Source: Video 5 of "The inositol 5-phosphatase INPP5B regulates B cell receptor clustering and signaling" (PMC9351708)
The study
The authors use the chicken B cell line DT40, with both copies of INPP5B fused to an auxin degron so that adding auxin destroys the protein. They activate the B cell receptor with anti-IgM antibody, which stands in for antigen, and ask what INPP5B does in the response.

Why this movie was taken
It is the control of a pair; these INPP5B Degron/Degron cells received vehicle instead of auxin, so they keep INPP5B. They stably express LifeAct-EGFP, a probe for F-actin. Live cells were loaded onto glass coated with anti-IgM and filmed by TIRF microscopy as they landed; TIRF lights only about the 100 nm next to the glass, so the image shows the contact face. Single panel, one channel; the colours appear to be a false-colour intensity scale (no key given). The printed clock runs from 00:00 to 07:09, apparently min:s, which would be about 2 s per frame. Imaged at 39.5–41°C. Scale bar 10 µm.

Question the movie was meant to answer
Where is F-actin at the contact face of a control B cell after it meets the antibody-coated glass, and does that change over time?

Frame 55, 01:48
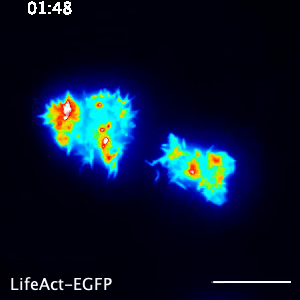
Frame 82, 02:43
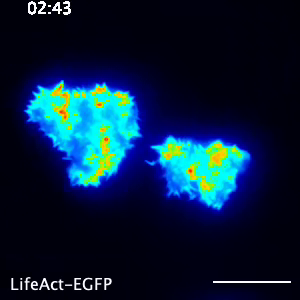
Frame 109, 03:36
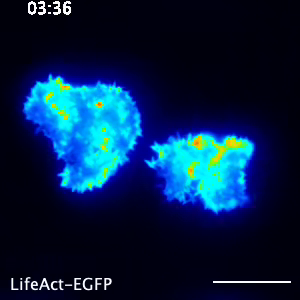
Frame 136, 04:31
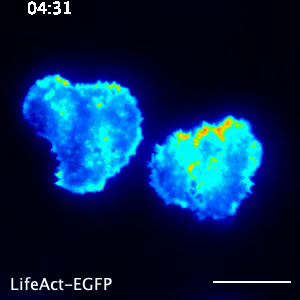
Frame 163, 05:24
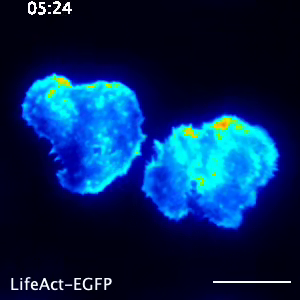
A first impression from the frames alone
The oldest contact sites keep the most interior actin, while the poorest zones are largely membrane added later. Seen: in the late-landing cell the darkest zone, beside the concave edge, is ground covered mainly after about 02:07, and it is dim soon after it forms. Puncta persist to the end in the founding ridge and lobe. In the neighbour, the lobe facing the first cell is already actin-poor when it rounds out (04:43–05:07), while a diffuse patch remains over its early contact. Inference: part of the apparent clearing may be thin, newly spread contact that never held a dense network, rather than removal of existing actin. The founding stores do also fade, so both processes probably contribute. This matters for measuring an INPP5B effect, because poorer spreading alone would reduce the actin-poor area.

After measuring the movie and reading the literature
One spreading cell added an actin-poor lobe
In one of two control B cells spreading on antibody-coated glass, a late-added lobe was poor in actin from the start rather than cleared of it, while in neither cell did the age of a contact site, as such, explain how much actin it kept.

What went against the finding comes first. I gave every pixel a contact time and followed its LifeAct index, recovered from the colours. In both control cells the oldest quarter of pixels does end brighter than the newest (44.8 vs 39.5; 60.8 vs 54.1). But onset and final level correlate at only -0.21 and -0.27, and rotating the age map gives equally strong values often enough, in 2 of 2 cells, that age cannot be credited. Age is also tied to distance from the edge. Old sites keep no clearly larger fraction of their actin: their brightest tenth falls by 72% and 61%.

The late-landing cell's dark zone was mostly covered before 02:07 (59%). It rose to a modest level and then lost about half, and it lies in a vertical band that may be uneven illumination.

What survives is narrower. In one of two control cells, the neighbour, the lobe facing the first cell is dim from birth: 1% of its dark patch ever reached cyan, and age-matched contact elsewhere in the same cell peaks at 74 against 53. Because ages match, being young is not the reason. The lobe's rim is 6-20% dimmer than the rest of the rim and its interior 22-31% dimmer, so uneven light or looser contact may explain part of it. No membrane channel exists to settle this; the cause is untested.

The other control cell has no clear equivalent. Its dim late sector starts at 67 and falls to 28, which is clearing. The share of final dim area that was never dense, 33% and 87%, moves with the threshold, and depleted cells score as high on a similar history measure without clearing anything, so I do not lean on it. I also dropped the idea that early local actin leaves a lasting imprint: it beat its null in one of two cells.

The caution about spreading applies to area measures such as percent area cleared (PMC8076898). This paper's plots instead follow user-chosen foci from 2 min, and spreading area is plotted separately. In pixels covered before 2 min, control cells keep 0.47 and 0.63 of their signal, depleted cells 1.10 to 1.36, which agrees with the paper.

The result is a modest refinement of known actin clearance, resting on one lobe in one cell, in compressed false colour.

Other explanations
R1 Clearing only. For: the brightest 10% of old pixels fall by 72% and 61%; 67% of the left cell's final dim area once reached cyan; the left cell's dim late sector falls from 67 to 28. Against: the neighbour's lobe. As the only process in both cells about 0.1; as the main process in the left cell about 0.6.

R2 Uneven TIRF light or contact. For: the left cell has vertical bands through its dark zone (middle vs lower third r 0.92-0.95 from frame 130; late autocorrelation at 27 px +0.31 along y, -0.26 along x), the dim auxin cell is also striped, and the lobe's rim is 6-20% dimmer. Against: upper vs middle third r only 0.05-0.18 over the same frames; the lobe's interior deficit exceeds its rim deficit. About 0.3 for part of the left dark zone, 0.25 as the main cause of the lobe.

R3 Bleaching. Against: auxin cells gain signal in old pixels, assuming equal exposure. About 0.1.

R4 Distance from the edge. Tied to onset at -0.73 to -0.82; cannot be separated.

R5 The history measure is partly built in. Against my reading: in auxin cells, which do not clear, 95-100% of the dimmest quartile also never exceeded the cell's median peak; in control cells 75% and 99%. 'Never dense' by itself does not identify a special process; the age-matched comparison is what carries the lobe.

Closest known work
Nearest: PMC8076898 (opened, passages): A20 B cells on anti-IgG; percent of contact area inside the peripheral ring that is cleared of actin at 30 min falls together with spreading after cofilin or Wdr1 depletion. Same: spreading with an actin-poor interior. Differs: an area measure, so the reader's caution applies there; no history of the poor area in the passages read. Left as new: one lobe in one cell, shown age-matched to be dim from birth.

PMC9351708 (source, opened): same movie and foci clearance; no pixel ages in the passages read.

PMC4448150 (opened, passages): killer T cells; actin-rich first contact then central depletion, also on coated glass by TIRF.

PMC10715734 (opened, passages): mouse B cells; interior foci come from lamellipodial networks and move inward, so a fixed pixel's actin need not be its original actin.

PMC10705906, PMC8236648: seen in search only.

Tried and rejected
Contact age as the cause of retention: inside the rotation null in 2 of 2 cells. Larger fraction kept by old sites: not found. Dark zone of the left cell mainly after 02:07: 59% earlier. A lasting imprint of early local actin: above its null in only 1 of 2 cells, dropped. 'Never dense' as a signature: auxin cells score as high. A dim-born lobe in the left cell: not found. Uneven light: remains possible for the left dark zone and for part of the lobe's dimness. First segmentation handled the two cells wrongly and was replaced.

